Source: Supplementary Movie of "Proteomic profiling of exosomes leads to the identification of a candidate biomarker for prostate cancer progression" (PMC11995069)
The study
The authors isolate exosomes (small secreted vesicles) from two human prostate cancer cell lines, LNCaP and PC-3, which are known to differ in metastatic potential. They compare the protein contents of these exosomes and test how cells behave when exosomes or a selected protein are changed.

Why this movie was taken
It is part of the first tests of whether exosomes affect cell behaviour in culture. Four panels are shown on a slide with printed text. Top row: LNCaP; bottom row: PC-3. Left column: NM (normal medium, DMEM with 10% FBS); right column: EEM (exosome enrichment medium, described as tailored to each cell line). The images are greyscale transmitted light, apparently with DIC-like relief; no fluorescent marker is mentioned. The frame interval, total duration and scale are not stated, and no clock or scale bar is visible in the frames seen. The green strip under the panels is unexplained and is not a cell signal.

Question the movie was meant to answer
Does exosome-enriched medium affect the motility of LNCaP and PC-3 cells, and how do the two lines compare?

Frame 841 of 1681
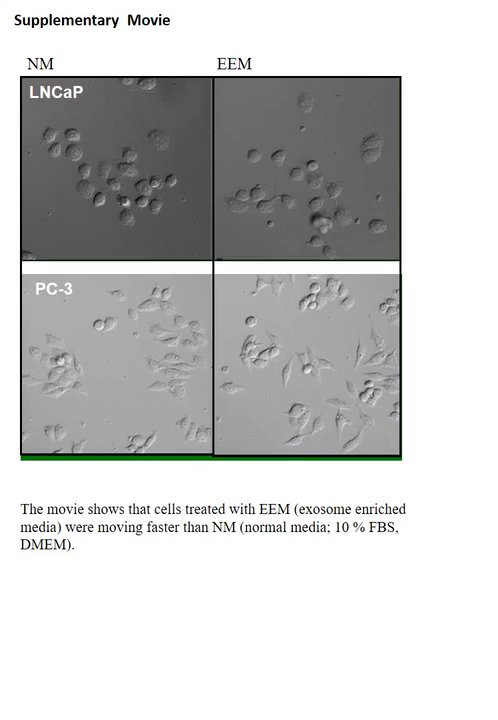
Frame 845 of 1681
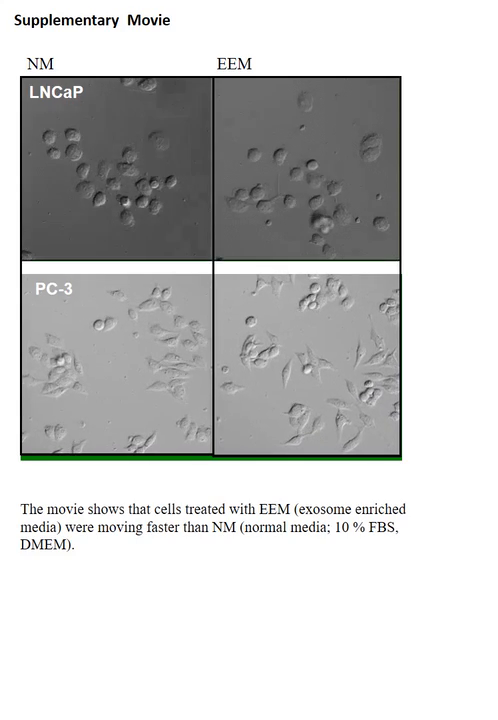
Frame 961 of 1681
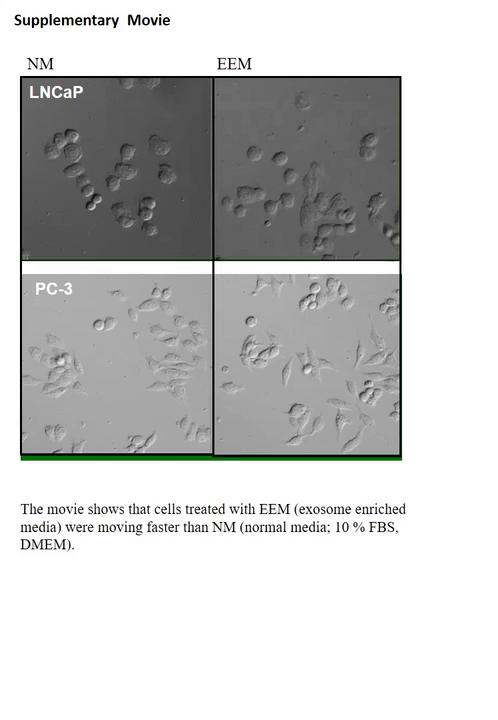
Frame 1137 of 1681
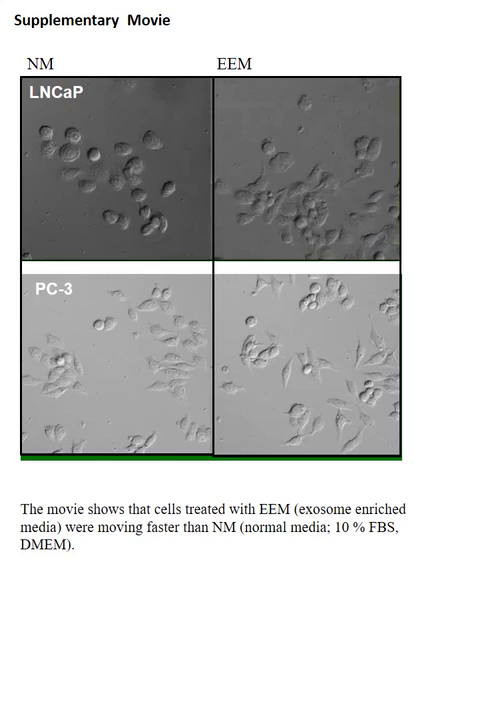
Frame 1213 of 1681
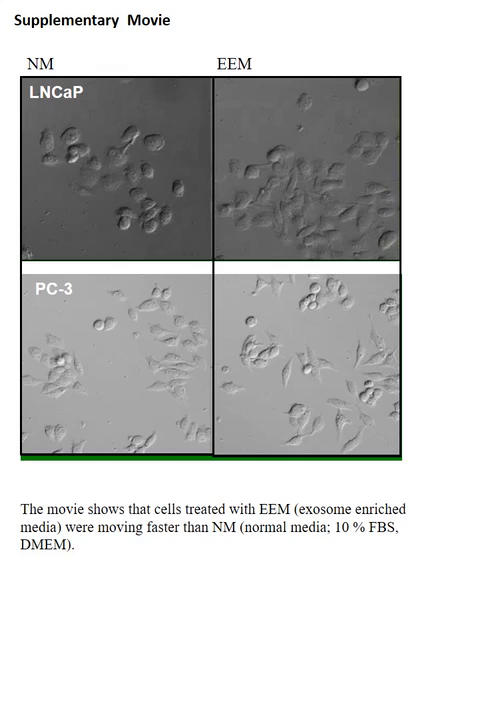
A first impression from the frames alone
A two-cell rotor turns persistently in one direction and stops at mitosis. Seen: two joined cells rotate about their shared boundary for about two turns without reversing. One partner then rounds and divides, and turning stops as the daughters spread. The partner divides later (by 1213). Established: pairs confined on adhesive islands can rotate this way. Here no pattern or obvious barrier confines them. Inference: oppositely directed protrusions may be coupled through the junction, with mitotic rounding removing one motor. Much of this motion yields no net travel, so displacement tracking would miss it.

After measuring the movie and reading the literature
Cancer cell pair spins, then stops at division
One joined pair of prostate cancer cells on an open dish turned about 2.3 times in one direction and stopped around the time one cell rounded up to divide, but a pair in ordinary medium also spun, and pairs paused without dividing, so neither the exosome medium nor division is shown to be the cause.

What cannot be tested comes first: this movie has no marker, inhibitor or mitotic block, and there is no second movie. The cause of the turning and of its stop is therefore inference.

What is seen is clear in the one named pair. Two LNCaP cells in exosome-enriched medium, apart from their neighbours, are still at first (844-895), then turn about their shared boundary. By about frame 1070 the axis has advanced some 840 degrees, or 2.3 turns, counter-clockwise, with backward steps of at most about 3 degrees in the main axis measure. The background does not move, and the measure recovers known rotations. Image registration gave only about 560 degrees; it proves to read low under fixed shading, which explains part of the gap but not all.

The pair stops at 1069-1075 while one partner rounds; that cell cleaves at 1123-1129. This is one event. Against division as the cause, the run contains two earlier slow periods, ending at 985 and 1051-1054, without a spherical cell, and the brightness rise of rounding comes during or after the stop. Turning also did not simply end as the daughters spread: the group's axis shifted slowly clockwise until the partner divided, partly perhaps through shape change.

A pair in normal medium also turned counter-clockwise, 1.5 turns over 1090-1165 and 0.9 over 1183-1234; between them the cells cannot be told apart, so I do not join the stretches. Exosome medium is thus not needed. None of three PC-3 pairs measured, all in normal medium, spun persistently. These pairs were picked by eye, so they give no frequency and no comparison of lines.

Crawling of two joined cells past each other is the likeliest account (about 90%). That mitosis stopped it is only possible (about 40%).

The source paper uses the movie for speed; its one figure and the supplement sections read show no rotation. The nearest paper I opened describes persistent one-way rotation of unconfined T84 carcinoma colonies and cites division-associated switching in confined groups (PMC9943890); a model gives reversal after synchronous division (PMC4686989). Several primary papers could not be opened. What remains new is a LNCaP two-cell example and a single stop near mitosis, worth counting elsewhere but not established here.

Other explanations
1) Swapping, oscillation or aliasing: about 3% for the EEM pair; steps are below 90 deg and interfaces pass continuously through all orientations. 2) Passive rolling, flow or stage rotation: about 4%; debris fixed, drift 0.2 px or less, neighbours do not turn in step. 3) Stop coincides with mitosis by chance, or an ordinary pause was prolonged: about 50%; two slow windows without a spherical cell in the same run and n=1. 4) Exosome medium causes spinning: under 10%; an NM LNCaP pair also turns. 5) Inherited left-right bias: cannot tell; both are counter-clockwise on screen, n=2.

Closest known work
Nearest opened: PMC9943890: T84 colon carcinoma colonies on plain culture plates rotate persistently in one direction without confinement. Same: unconfined carcinoma cells, persistent direction. Differs: multicellular colonies; no two-cell rotor stopping at mitosis in the passages read. It also reports, citing Siedlik 2017, that division is associated with switching of rotation direction. PMC4686989 (opened): model in which synchronous division reverses confined rotation in nearly 60% of cases and asynchronous division does not; it summarises models of rotating confined cell pairs. PMC10039078 (opened): rotating spherical tissues; no match for doublet or division. Not open: Siedlik PMC5474845, Camley PMC4205601, Tanner PMC3277511. Left as new: an unconfined LNCaP two-cell example, and one stop near mitosis in such a pair.

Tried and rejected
Registration as the main measure: biased low under fixed shading, exact for rigid rotation. Frame-difference regions misplaced in a check, redone in a check. Axis jump at 1123: mask change at cleavage. NM pair summed as 2.6 turns: withdrawn, because 1168-1183 is unresolved. NM pair beyond 1249: viewed, not measured; neighbours touch. Four-cell stage after 1200: no persistent spin. Other EEM LNCaP cells on the left of the panel to 1192, every 9th frame: no separate isolated pair to score. Hours per turn: no clock.

